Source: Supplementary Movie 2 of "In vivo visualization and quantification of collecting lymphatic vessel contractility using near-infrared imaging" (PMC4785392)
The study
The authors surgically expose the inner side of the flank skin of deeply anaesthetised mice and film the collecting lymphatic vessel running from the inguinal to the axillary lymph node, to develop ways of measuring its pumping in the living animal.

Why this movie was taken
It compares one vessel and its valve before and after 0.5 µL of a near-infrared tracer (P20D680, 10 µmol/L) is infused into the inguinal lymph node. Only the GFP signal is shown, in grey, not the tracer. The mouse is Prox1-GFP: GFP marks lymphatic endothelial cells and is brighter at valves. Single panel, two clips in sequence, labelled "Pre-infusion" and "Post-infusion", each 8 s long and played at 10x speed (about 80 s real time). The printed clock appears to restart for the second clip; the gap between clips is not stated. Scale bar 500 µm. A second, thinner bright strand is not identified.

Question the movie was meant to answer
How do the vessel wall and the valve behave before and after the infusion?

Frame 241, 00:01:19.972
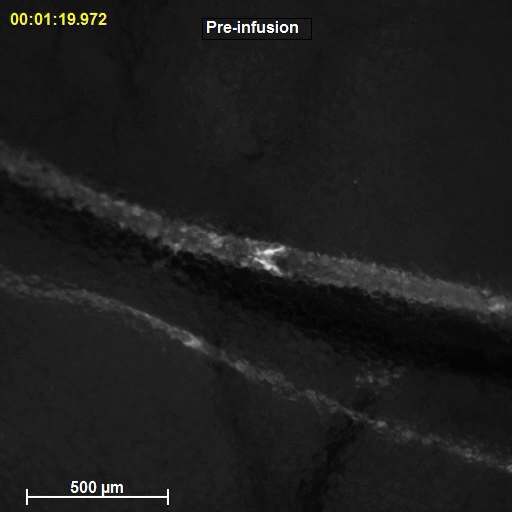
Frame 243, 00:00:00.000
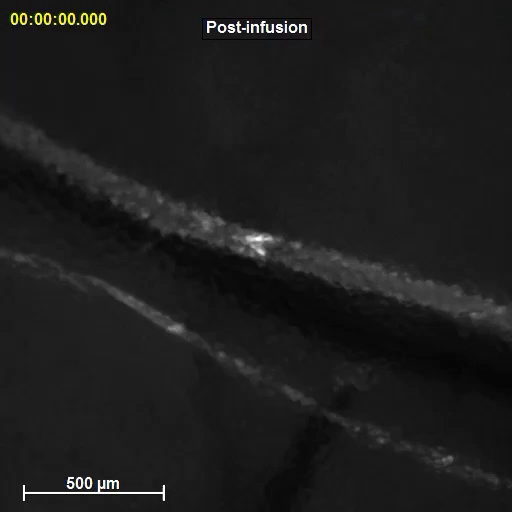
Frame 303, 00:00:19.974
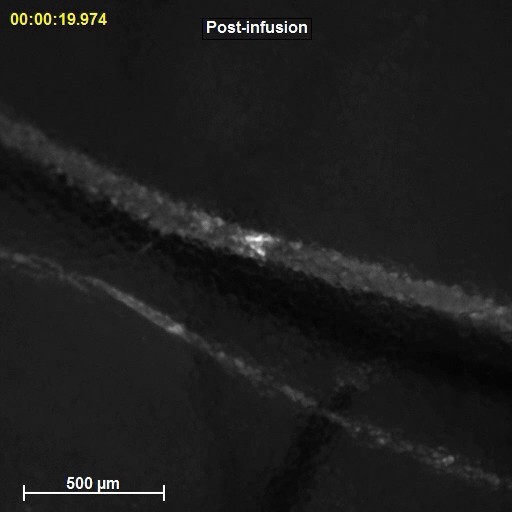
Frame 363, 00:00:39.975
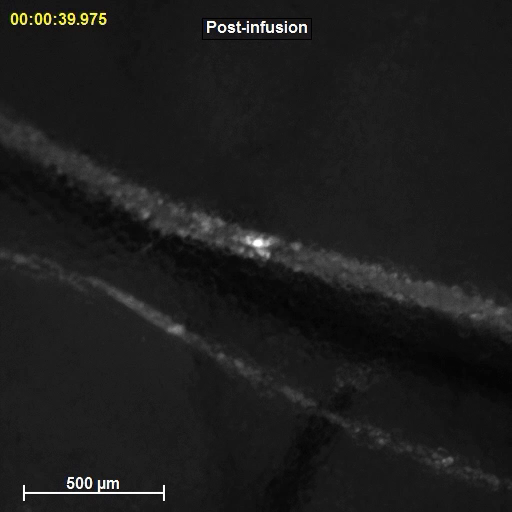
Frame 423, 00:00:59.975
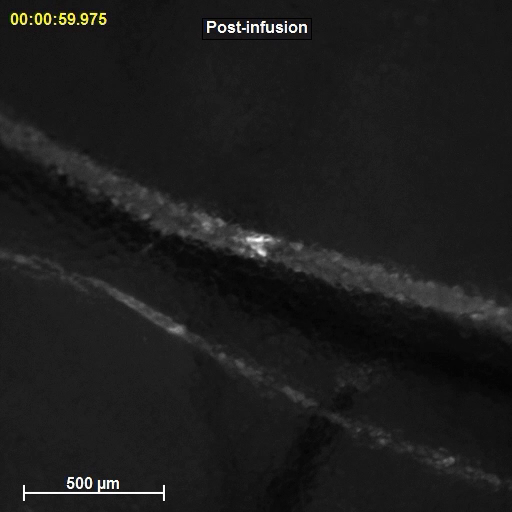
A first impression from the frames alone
Leaflets meet as the squeeze begins but part before the tube is tightest. Frames: the patch appears at about 21–22.5, 31–32.5, 40–42, 50.5–52.5 and 60.5–62.5 s, whereas the wall is tightest near 24, 33.5, 43.5, 53.5 and 64 s. The valve is therefore already apart for the last 1–1.5 s of narrowing. Known: a valve closes when downstream pressure exceeds upstream and opens when this reverses. Inference: one stroke may have two phases. Pressure beyond the valve rises first and shuts it; then the upstream segment, which narrows more (about 30% against about 25%), pushes it open and ejects lymph while both sides are still squeezing. Alternatively, late reopening simply allows leakback. The two readings predict opposite flow late in the stroke.

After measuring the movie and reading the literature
Valve shuts as squeeze starts, reopens near its end
In six of eight squeezes of one mouse lymph vessel the valve leaflets came together for one to two seconds during narrowing and parted again close to the tightest point, and a faster movie from the same paper shows a valve reopening clearly during narrowing in seven of seven measured closures, as expected if lymph is being pushed forward.

First, what failed. The main movie cannot show that the leaflets part 1-1.5 s before the tube is tightest. It holds two real frames per second. By a lenient rule the valve opened before both wall minima in three of six strokes; by a strict one in one of six. No flow or pressure was recorded, so whether lymph moves forward or back at reopening is untested.

What is seen: in six of eight strokes after infusion a compact bright patch replaces the open V for about one to two seconds. It behaves as a two-state switch unrelated to focus. It appears early in narrowing in five of the six and later in the other. The strokes at 0-8 s and 69-76 s lack it; the first is cut by the start of the clip. At the first open frame the walls had completed 85-100% of their narrowing. The proposed difference in squeeze between the two sides depends on position.

Movie 3, at about five frames per second with wall visible on both sides, is the better test of reopening. In seven of seven measured closures the valve reopens while both sides are still narrowing. An eighth cycle, near 7.5 s, shows no closure. Against the first reader's full sequence, those seven closures begin while the downstream segment is still widening, not as the squeeze begins. Movie 11 gives no usable phase: 12 of 21 openings fall in narrowing, with one side measured. Movie 10, vehicle-treated and unperfused, shows no gating.

Reopening while the upstream wall empties is the expected ejection phase, and the authors say so: the valve opens during contraction of the upstream lymphangion. Fig 1d shows the states. Isolated vessels and models agree. Ejection is therefore favoured over leak, by inference.

Why the valve first closes is not settled. If downstream contraction shut it, the downstream wall should lead. Beside the valve it does not in four of five strokes from 20 to 61 s, and the stroke near 70 s, with a 0.3-0.6 s downstream lead, has no patch. Only the far downstream stretch leads on average, by less than one sample; that would fit the backward-travelling waves reported elsewhere, but is not established here. Closure at the onset of contraction is already present in a simulation.

What remains is one vessel in which a nearly synchronous stroke may or may not include a brief closure. That is too little for more than a note.

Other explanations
1. Late reopening lets lymph leak back: about 10%. Seen against it: in Movie 3 opening occurs while the upstream segment empties. Untested directly; needs particle velocity.
2. Leaflet tilt or vessel rotation rather than sealing in the main movie: about 20%. For: the patch merges with the upper arm and a split lower arm remains, and the valve is seen differently after infusion. Against: two-state switch and clear V-to-Y closure with the same brightening in Movie 3. A seal cannot be shown at this resolution.
3. Focus or display artefact: under 5%. Focus equal in patch and open frames (1.48 v 1.50); clipping exists but does not change shape.
4. The order 'opens before tightest' in the main movie is below the sampling limit: about 50% for any one stroke; only 1 of 6 strokes passes the strict test.

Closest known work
Nearest: PMC4785392 (source, opened): opening during upstream contraction, as here; its closure 'shortly after' downstream contraction fits Movie 3 and differs from Movie 2, where the leaflets meet as narrowing starts.
PMC6650476 (opened, passages): simulation in which the inlet valve closes and the outlet valve opens as a lymphangion begins to contract; cites valves biased open with backflow as the downstream lymphangion contracts. Same kind of closure at contraction onset; simulated.
PMC5608746 (opened, passages): isolated rat vessels and model; outlet valve opens only during upstream contraction; intermediate valves stay open under synchronised contraction; more complex states expected in vivo. Patch-free strokes resemble this.
PMC12148206 (opened, passages): contraction waves biased retrograde; cites 93% retrograde in mouse popliteal vessels. No leaflet timing in passages read.
PMC8357335 (opened, introduction and methods passages): particle velocimetry, the method needed here.
Left as new: only that closing and reopening can both fall within one nearly synchronous stroke in vivo and may be skipped (one vessel, 6 of 8 strokes).

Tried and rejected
Automatic centreline failed; replaced by a hand-anchored one. Total brightness and saturated area separated valve states poorly; the blur-equalised ratio worked. Downstream lead as predictor of the patch: failed. Movie 11 timing: one-sided diameter at 0.8 s, 12 of 21 openings during narrowing, closings in either phase. Movie 3 upstream trace at x 390-430 had dropouts, so x 440-500 was used; its 94% in the 31.6-35.5 s closure is an outlier. Not run: particle flow or pressure (not in the data).

